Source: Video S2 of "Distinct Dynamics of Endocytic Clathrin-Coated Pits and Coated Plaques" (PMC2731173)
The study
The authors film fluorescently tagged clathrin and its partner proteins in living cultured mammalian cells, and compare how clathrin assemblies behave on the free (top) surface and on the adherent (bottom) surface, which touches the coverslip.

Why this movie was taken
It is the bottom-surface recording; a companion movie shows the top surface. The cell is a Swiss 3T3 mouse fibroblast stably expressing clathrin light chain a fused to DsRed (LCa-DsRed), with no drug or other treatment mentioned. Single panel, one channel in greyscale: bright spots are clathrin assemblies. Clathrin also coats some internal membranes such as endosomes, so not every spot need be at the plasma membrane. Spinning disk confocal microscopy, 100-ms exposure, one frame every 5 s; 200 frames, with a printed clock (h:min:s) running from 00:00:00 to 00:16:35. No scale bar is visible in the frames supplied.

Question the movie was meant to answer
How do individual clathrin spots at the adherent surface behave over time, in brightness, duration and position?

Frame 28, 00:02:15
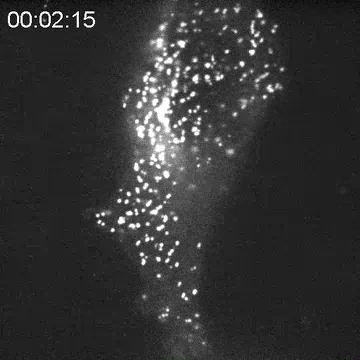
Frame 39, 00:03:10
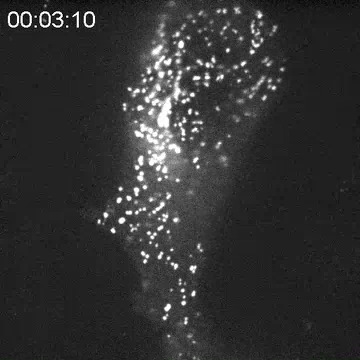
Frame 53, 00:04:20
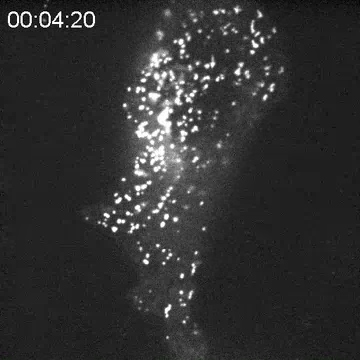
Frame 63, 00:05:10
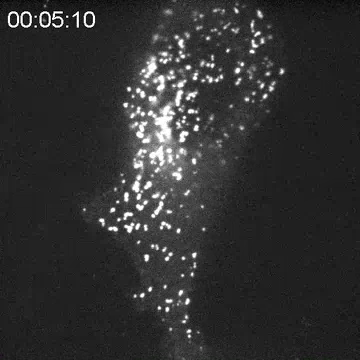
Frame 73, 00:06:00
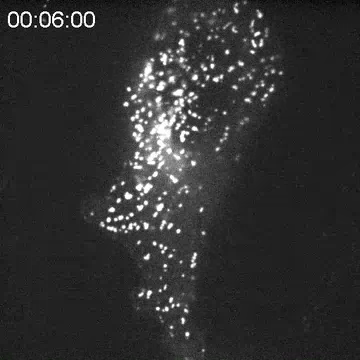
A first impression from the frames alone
A thin, dim upright streak is seen repeatedly at the same site and orientation across most of the movie. Seen: a short narrow upright line, thinner and fainter than the round assemblies, is visible in sampled frames near 1:50-2:15, 4:15-4:20, 8:25-9:25, 10:45-11:50, 13:00 and 15:05-16:35, at about the same place each time. It is sometimes beaded and sometimes continuous. The notes track the brighter vertical row but not this streak. Inference: the cell has a fixed linear site that is lightly coated again and again, or one persistent slender clathrin-bearing structure such as a membrane fold, an adhesion-guided lattice or a tethered tubule. Its dimness and narrowness make it unlike both the large plaques and ordinary pits.

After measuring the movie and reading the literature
The streak is two neighbouring long-lived clathrin spots
In this one cell the faint upright streak is real, but in most frames it is two clathrin spots sitting one above the other at fixed places for nearly the whole 16.6 minutes, which fits the long-lived patches and repeat-use sites the paper already describes.

The first reader noticed a faint upright streak that seemed to come back at one place in this fibroblast's broad end. The place and orientation are right. The recurrence and the single-line reading are mostly wrong. This is one streak in one cell, and no stain or second channel exists at the site, so its cause cannot be tested here.

The streak stands above the mean of its flanks in 200 of 200 frames and is there in frame 1. The impression of return came from sampling stills of something that brightens and dims. Row profiles show two peaks, near y 58 and y 66, in 20 of 20 ten-frame averages. The gap between them is clearly dark in 82.5% of frames and filled in 9.5%. The bright vertical row nearby, measured the same way, is filled in 80-82%, so the measurement can recognise a line. The two intensities are weakly related (detrended r = 0.15).

Unbroken occupancy is less secure. A neighbour outshines the lower site in 37 frames, mostly 24-47, and the upper in 10, mostly 158-165. The upper nearly goes out at 163-165 and then recovers.

The object is not an odd class: its spots are about 10th and 12th dimmest of 40 persistent peaks, and 31 of 39 pre-selected persistent sites are occupied in every frame. Close pairs of such sites show no significant vertical preference (p = 0.30), although paired windows show a modest vertical excess that the bright row may explain. Camera pattern is excluded.

The simplest biology is two neighbouring plaques, or sites where coats re-form, on the adherent membrane. The source paper describes both here. One tension deserves saying: occupancy for about 995 s is longer than almost all the plaque lifetimes plotted for three such cells (269±130 s, n = 104). Coats re-forming at a fixed site, or structures that outlast the movie and escape scoring, could both explain that. I cannot choose between them.

Video S6, another Swiss 3T3 cell, has elongated upright rows before the drug, a loose match. Clathrin coats shaped like lines are known on collagen fibres (review), and flat lattices mark integrin adhesions. Nothing in this movie shows a fibre, and one pair of dots cannot establish a track, so I give that reading about 8%. The streak is real, ordinary for this surface as far as tested, and of low interest.

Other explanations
(1) One slender clathrin-bearing structure (fold, fibre-guided or tubular lattice). For: x is constant to about 1 px; thin tail in some frames (3, 35); persistent elongated rows in S6 (17, 36). Against: gap dark in 82.5% of frames against a filled control row (39); weak intensity relation (16). About 10%.
(2) A common linear cue (matrix fibril, stress fibre) beneath two separate sites; compatible with the best explanation. For: windows with two persistent slots are somewhat commoner vertically (18 of 1,520 in >=18 bins, 13 in all 20) than horizontally (10 and 1), but windows overlap and the known bright vertical row may supply them (40). Against: close pairs of persistent sites show no significant vertical excess (39% against 34% jittered, p = 0.30; 28). Untested directly. About 15%, overlapping.
(3) Tethered endosomal tubule. Against: peaks stay put for about 16 min. No TIRF to exclude it. About 4%.
(4) Camera or codec pattern: no match outside the cell; intensity varies and nearly vanishes (10, 28). <1%.
(5) An empty site repeatedly coated for the whole streak: some contrast in 200/200 frames (10); the upper site nearly empties around frames 163-165 (28). About 5%.

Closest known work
PMC2731173 (opened; source, nearest): long-lived plaques and hot spots on this same surface. Same: fixed, fluctuating, long-lived spots. Left over: one pair that looks like a line, and persistence at or beyond the long end of the plotted lifetimes; neither is shown to be a new phenomenon.
PMC5511353 (opened, passages): plaques as actin-controlled hubs; little overlap with basal stress fibres in N-WASP-knockdown cells, mildly against a stress-fibre track.
PMC10225744 (opened, passages): persistent flat lattices coincide with integrin αvβ5 reticular adhesions; possible cause, untested here.
PMC13522860 (opened, passages; review): tubular clathrin/AP-2 lattices along collagen fibres, the nearest line-shaped coat; ours is mostly two beads, with no matrix label.
PMC6148028 (not opened, abstract only): long-lived plaques depend on αvβ5 and substrate rigidity.

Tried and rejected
Recurrence from an empty background: rejected for the streak as a whole, contrast present in 200/200 frames (10), with the caveat of neighbour glow in the runs named (40).
Single continuous line: not supported in 82.5% of frames; the control row is filled in 80-82% (39).
Unusual dimness: rejected, about 10th and 12th dimmest of 40 (16).
Camera pattern or duplicate frames: rejected (2, 10).
Rarity: vertical and horizontal single-ridge windows are persistent equally often (6.6% and 6.1%; 10).
General vertical alignment: no excess in close pairs (28); a modest, non-independent vertical excess in paired windows (40).
My earlier streak-against-row comparison (0.10 and 0.49; 28) is dropped because its range included rows beyond the peaks; a check replaces it.

